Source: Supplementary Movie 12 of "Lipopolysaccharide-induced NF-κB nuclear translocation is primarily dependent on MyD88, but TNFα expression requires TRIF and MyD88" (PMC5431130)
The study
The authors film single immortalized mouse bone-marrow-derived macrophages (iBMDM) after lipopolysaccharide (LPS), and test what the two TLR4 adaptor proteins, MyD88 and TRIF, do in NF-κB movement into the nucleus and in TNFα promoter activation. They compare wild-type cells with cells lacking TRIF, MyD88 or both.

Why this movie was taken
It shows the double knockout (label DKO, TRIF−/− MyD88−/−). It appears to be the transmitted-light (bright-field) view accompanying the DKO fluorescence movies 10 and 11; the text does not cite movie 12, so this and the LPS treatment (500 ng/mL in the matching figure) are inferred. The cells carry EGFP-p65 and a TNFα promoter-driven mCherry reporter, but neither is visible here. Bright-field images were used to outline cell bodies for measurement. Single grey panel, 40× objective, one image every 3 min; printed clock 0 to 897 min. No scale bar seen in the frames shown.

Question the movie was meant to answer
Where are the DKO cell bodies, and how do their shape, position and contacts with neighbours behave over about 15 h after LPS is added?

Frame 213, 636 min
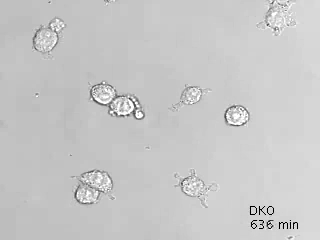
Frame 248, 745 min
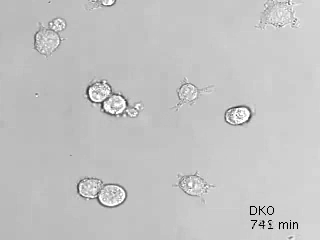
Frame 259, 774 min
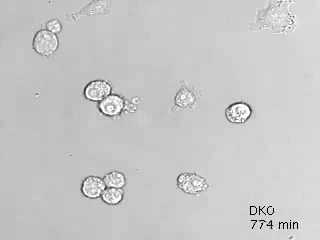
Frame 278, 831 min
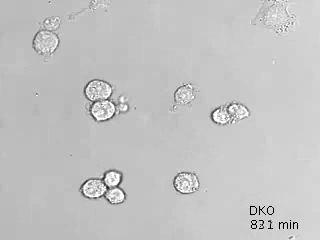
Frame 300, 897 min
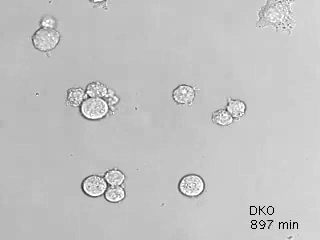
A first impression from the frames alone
Mitoses cluster at the end after about 12 h without any resolved division. Seen: no division is resolved among roughly eleven cells until two bodies appear at 756 min. More follow at 822 and 855 min, and the carrier and lower central cell become smooth spheres or ovals by the end. The old partner in the lower-left pair also looks smoother and larger at 897 min, but this is weak evidence. Inference: an even division rate would rarely put three to five entries into the last few hours. Partial synchrony could come from plating or medium change, a temporary cell-cycle delay after LPS or light exposure that is later released, or shared ancestry. Macrophage activation is known to restrain cycling, so cells lacking both adaptors may escape that restraint. One field and chance remain strong alternatives.

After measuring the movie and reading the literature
Double-knockout macrophages divide only near the end
In one 15-hour film of macrophages lacking both LPS adaptor proteins, no division was found for 12 hours, then three of about ten cells divided and two more rounded up as if to divide, but why is untested.

The decisive tests are missing: there is one DKO field, no untreated field, no low-light control and no lineage before time zero. The timing is seen; its cause is untested.

The first reader was right about the event. In the DKO field 3 of about 10 followed cells split: the lower-left right-hand cell at 756 min, the mid-right cell at 822 min and the debris carrier's partner at 852-855 min. Two more, the carrier and the lower central cell, become smooth spheres at about 870 and 885 min but do not split before the end; mitosis there is inferred. The EGFP-p65 view shows cells dimming as they round, clearly for the first two and weakly for the third. Loss of the dark nucleus did not time entry well, since some rounded cells lacked it long before. The old lower-left partner keeps its nucleus and is not mitotic.

I found no division before 714 min in sampled frames. Extra bodies near 400 min are a dying cell and a drifting body.

The timing is uneven: five entries within 168 of 897 min has P=0.0055, and the three cleavages alone 0.034. Both were chosen after the fact and assume unrelated cells. An assumed 18-24 h cycle predicts 5-7 divisions in the silent period, which speaks against pure chance.

Of three other-genotype fields, none shows the same pattern. TKO cleaves at 45 and about 423 min. MKO has an abnormal division at about 612 min and another at about 840 min, both at the frame edge. In WT 0 of 8 cells complete division; one rounds and then blebs near 885 min. Late timing in DKO versus the rest gives P=0.17, but between about 0.05 and 0.11 under other countings, so the comparison is open.

Escape from LPS arrest is plausible, as TRIF-dependent G0 arrest is known in human macrophages (PMC7109521). Yet escape predicts division all along, and MKO divides with TRIF present. Plating eight hours before, repeated laser exposure, kinship or chance is likelier as a group, though the TKO division at 423 min counts against a shared delay.

The paper excludes dividing cells and, in what I read and viewed (text, supplement text, Figs 1 and 3), does not time them. Figs 2 and 4 were not opened. What is left as new is a small description from one field; interest is low.

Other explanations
1. LPS restrains cycling through MyD88/TRIF and DKO escapes (about 10%). For: 3 of about 10 DKO cells divide against 0 of 8 WT; human macrophages show TRIF-dependent, MyD88-independent G0 arrest after LPS. Against: escape predicts division throughout, not 12 h of silence; MKO, which keeps TRIF, divides at about 612 and 840 min, the first abnormally and both at the frame edge. Needed test, not available: untreated fields and replicates.
2. Temporary LPS-induced hold, then release, in DKO (about 6%). For: silence begins with the film. Against: the paper finds no LPS-induced p65 translocation or reporter response in DKO, so an adaptor-independent route is needed. Untested without untreated DKO.
3. Roundings are death or detachment (below 3% for A-C; open for D and E). Against for A-C: clean cleavage, persisting daughters, dark nuclei back in A daughters by frames 288-292. For: the WT smooth sphere ended in blebbing.
4. Splice or repeated frames (below 1%): clock runs on and EGFP view agrees.
5. Divisions missed before 714 min at field edges (about 5%): edge cells change, central cells are continuous in sampled frames.

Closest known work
PMC7109521 (opened by passages), nearest: LPS through TLR4-TRIF, not MyD88, puts human primary macrophages into G0; it cites mouse reports of LPS effects on the cycle. Same: adaptor-dependent cycle control after LPS. Differs: human primary cells, marker blots at 18 h, no division timing or double knockout in the passages read. Left as new: only the descriptive timing of three cleavages in one DKO field.
PMC10620154 (opened by passages): strong 488 nm light prolongs mitosis in RPE1 imaged every 3 min for 12 h, citing others for inhibited entry. Same: interval, light effect. Differs: cell type, dose.
PMC8718804 (not opened, abstract): mitotic delay was not a sensitive readout of light damage in PC3 cells, which counts against the light reading.
PMC6303304 (not opened, abstract): measures sister-cell correlations.

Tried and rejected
Nuclear-hole ratio as a clock for mitotic entry: rejected, because it is low-contrast in rounded non-mitotic cells and the tracker jumped in D and E. Lower-left partner as mitotic: rejected, nuclear hole at 897 min. Small body by the upper-left cell as a daughter: rejected, drifts in and is nearly GFP-negative. Bright smooth cell at 57 and 63 min as mitosis: rejected, it spreads again within a frame or two.
Late (717 min or later) against earlier events, DKO versus other fields: 5/0 versus 2/3, Fisher P=0.17. This depends on what is counted. By hand from the same table: leaving out the WT rounding that died gives 5/0 versus 1/3, P about 0.05; completed cleavages only gives 3/0 versus 1/3, P about 0.11. All are post hoc with one field per genotype, so none settles a genotype difference.

